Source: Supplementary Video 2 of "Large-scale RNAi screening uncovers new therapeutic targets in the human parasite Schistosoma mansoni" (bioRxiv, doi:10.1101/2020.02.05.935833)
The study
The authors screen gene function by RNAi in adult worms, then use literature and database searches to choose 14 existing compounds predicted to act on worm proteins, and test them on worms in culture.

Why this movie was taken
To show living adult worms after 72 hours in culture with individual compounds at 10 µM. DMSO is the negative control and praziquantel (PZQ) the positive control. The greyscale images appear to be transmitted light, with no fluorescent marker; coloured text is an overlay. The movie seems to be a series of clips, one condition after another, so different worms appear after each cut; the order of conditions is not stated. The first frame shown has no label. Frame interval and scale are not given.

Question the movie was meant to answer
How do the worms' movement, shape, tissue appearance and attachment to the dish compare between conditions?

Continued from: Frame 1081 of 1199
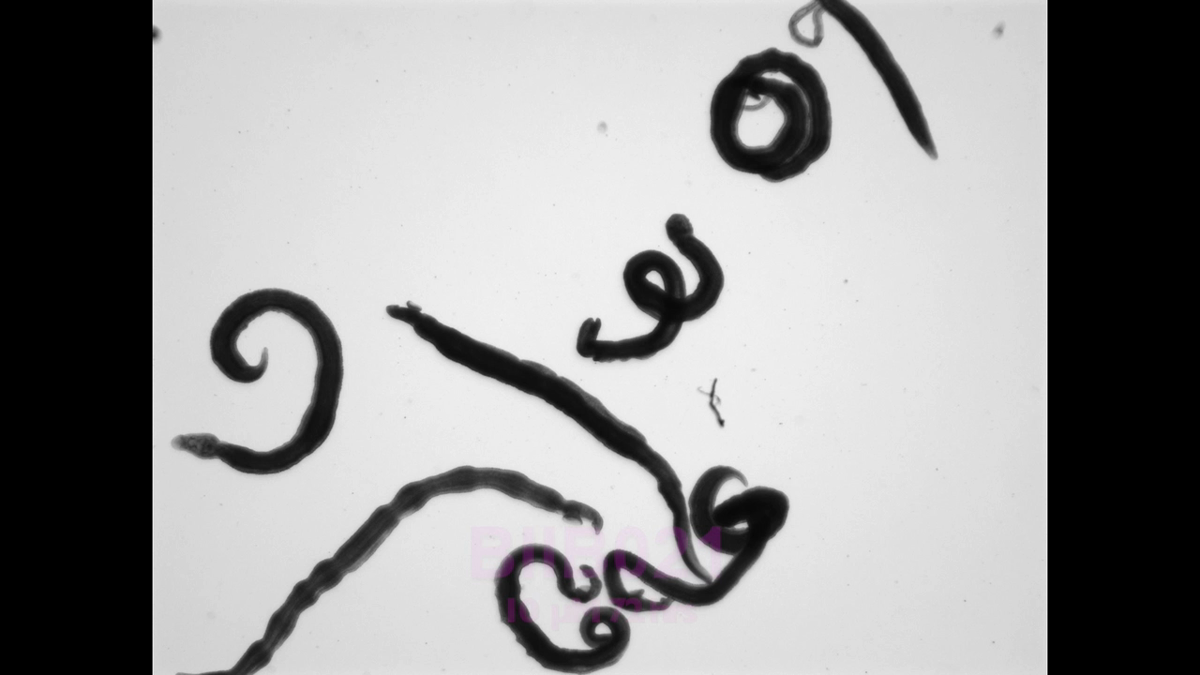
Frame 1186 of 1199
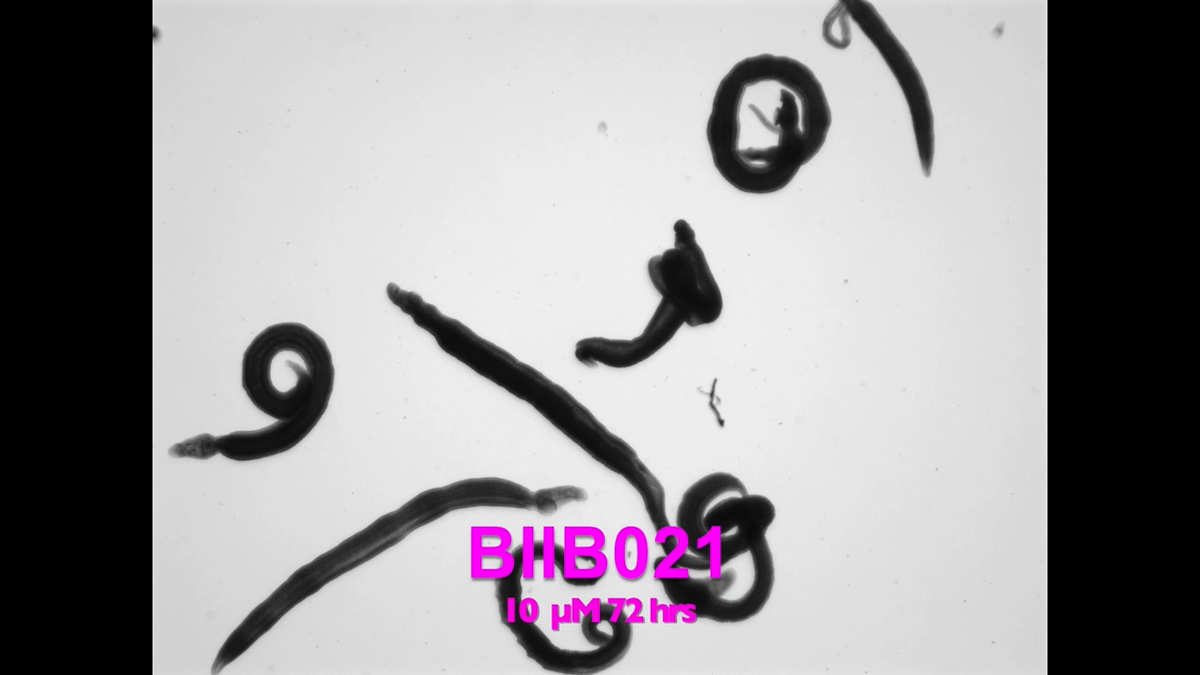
The BIIB021-treated worms still have nerves and trunk muscle producing clear, independent movements, slower than under the HDAC inhibitors but enough to show that their tight coils are not a fixed contracture. The far-left worm tightens slightly, reopens, then winds its hindbody into a closed coil late on, probably through stronger longitudinal contraction along the inner side. Its pale head stays nearly still, so its ventral sucker may grip, although heads of neighbouring worms shift.

The translucent lower-left worm draws in its tail, shortening as its swellings smooth out, and extends its hooked head, so those swellings were probably local contractions. The dark tangled worm beside the long worm's tail swings its free end round and pulls it in. The double ring loosens into a wider single loop, and the corkscrew worm folds late. The long central worm and the lowest coiled worm change less.

The central worm's scalloped forebody persists, so tegument damage remains possible, but no new breakdown appears. HSP90 inhibition may leave enough existing muscle and signalling proteins for movement at 72 hours, unlike the immobility under p97 inhibitors.

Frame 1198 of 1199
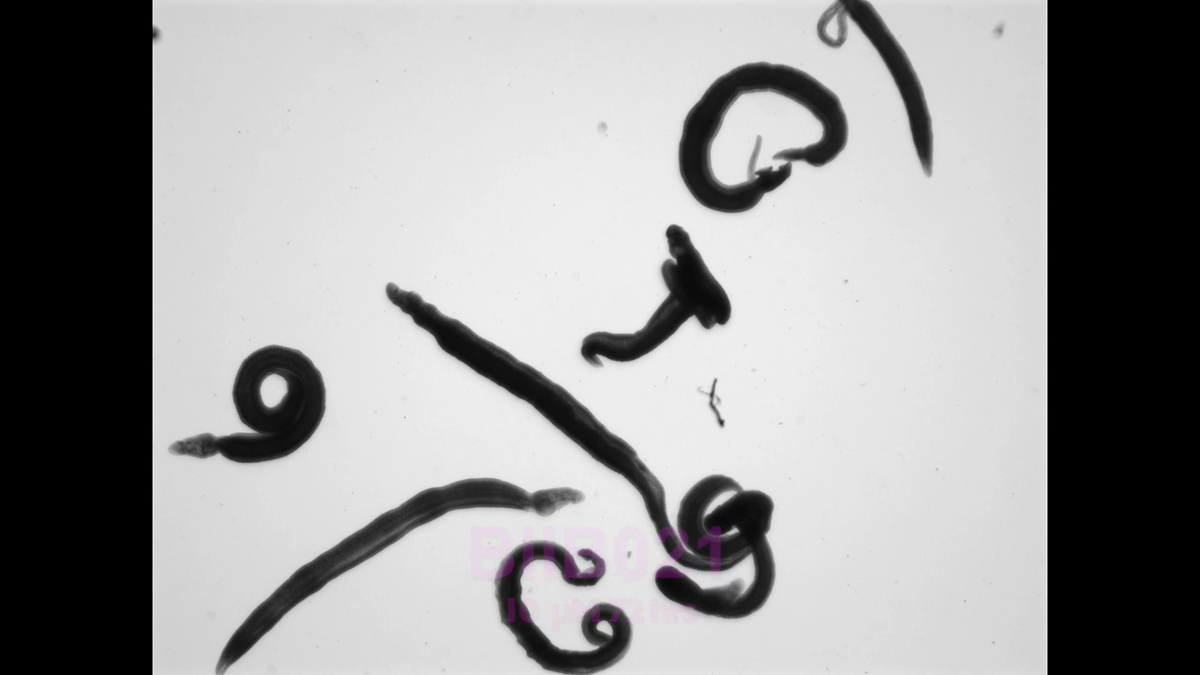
The BIIB021-treated worms' muscle is still quick to reverse: the ring-forming worm unwinds into an open C within these few frames, fast compared with most earlier changes in this clip. Its overlapping head and tail slide past each other and then separate, probably as inner-side longitudinal muscle relaxes while the opposite side pulls, though elastic recoil of the body wall may help. This further weakens the idea of fixed contracture. Meanwhile the far-left worm winds its hindbody tighter around a nearly still head, so each animal still keeps its own schedule.

The ring worm's opening exposes a dark, jagged head with projections, possibly suckers in profile or damaged tegument. A pale thread moves with the head, so it is probably attached, perhaps shed surface material or stuck debris. The corkscrew worm's folds only flatten slightly, and the long worms hardly change. At 72 hours, therefore, HSP90 inhibition leaves strong contractility, while any head damage remains unproven.

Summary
An adult schistosome moves by nerves coordinating circular and longitudinal muscle, grips with its suckers, and depends on a living syncytial tegument. Every clip shows different worms, compared at 72 hours rather than followed over time. DMSO worms (frames 1–118) coiled, stretched and shortened independently around anchored necks. Praziquantel worms (121–238) stayed short, opaque and motionless, drifting only passively, consistent with sustained calcium-driven contraction. Worms on the p97 inhibitors CB-5083 (241–358) and NMS-873 (361–478) were dark and still in varied postures with blistered or ragged surfaces, suggesting broad failure of protein quality control. Ixazomib worms (481–598) lay straight or gently arced, stouter in proportion than DMSO worms, and moved mainly their heads. Thapsigargin worms (601–718) kept a shared curl with slow, mostly hindbody contractions. Simvastatin worms (721–838) moved and anchored most like DMSO. Worms on the HDAC inhibitors panobinostat (841–958) and quisinostat (961–1078) moved strongly, with steady necks in only some. BIIB021 worms (1081–1198) coiled and uncoiled more slowly, until one opened its ring quickly in the last frames.

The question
The movie answers this partly. Active movement differs clearly: absent with praziquantel and both p97 inhibitors (238, 358, 478), weak or local with ixazomib and thapsigargin (598, 718), intermediate with BIIB021 (1198), and closest to DMSO with simvastatin and both HDAC inhibitors (838, 958, 1078). Shape also differs, from praziquantel crescents (121) to thapsigargin curls (601). Surface damage is most convincing under CB-5083 (241, 358); elsewhere, puckering or debris could mimic it. Attachment is only inferred, from neck anchoring in DMSO, simvastatin and some quisinostat worms, and from sliding bodies in several other groups. The movie cannot separate death from paralysis, although the authors describe worms as dead at lower doses of both p97 inhibitors. Few worms, unknown timing and possibly unequal magnification limit ranking.

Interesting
First, p97 inhibitors silenced the worms and were accompanied by surface damage, whereas ixazomib left head movement and mostly smooth margins (358, 478, 598). p97 may do essential work beyond proteasome delivery, or ixazomib may inhibit incompletely. The difference in movement is clear; that in the surface is less so, because the ixazomib worms appear at about half the area and another proteasome inhibitor, MG-132, does peel the tegument (PMC5595316). Measuring proteasome activity and ubiquitin-conjugate build-up across doses, alongside p97 and β5-subunit RNAi and surface electron microscopy, would test it.

Second, residual movement was mainly in the head under ixazomib but the hindbody under thapsigargin (598, 718). Regional muscle or nerve supply may differ in its dependence on protein turnover and calcium stores. Confidence is moderate to low. Regional motion tracking with calcium imaging, and thapsigargin in calcium-free medium, could test this.

Third, HDAC-inhibited worms kept strong trunk movement while anchoring varied: panobinostat necks mostly wandered, but two quisinostat worms swung the mouth end about a nearly still neck while another's neck swept widely (958, 1078). Sucker grip may weaken before trunk contractility, unevenly between animals, though strong movement could itself dislodge worms. Confidence is low. A flow-detachment assay over time, with sucker staining and RNA sequencing, would help.

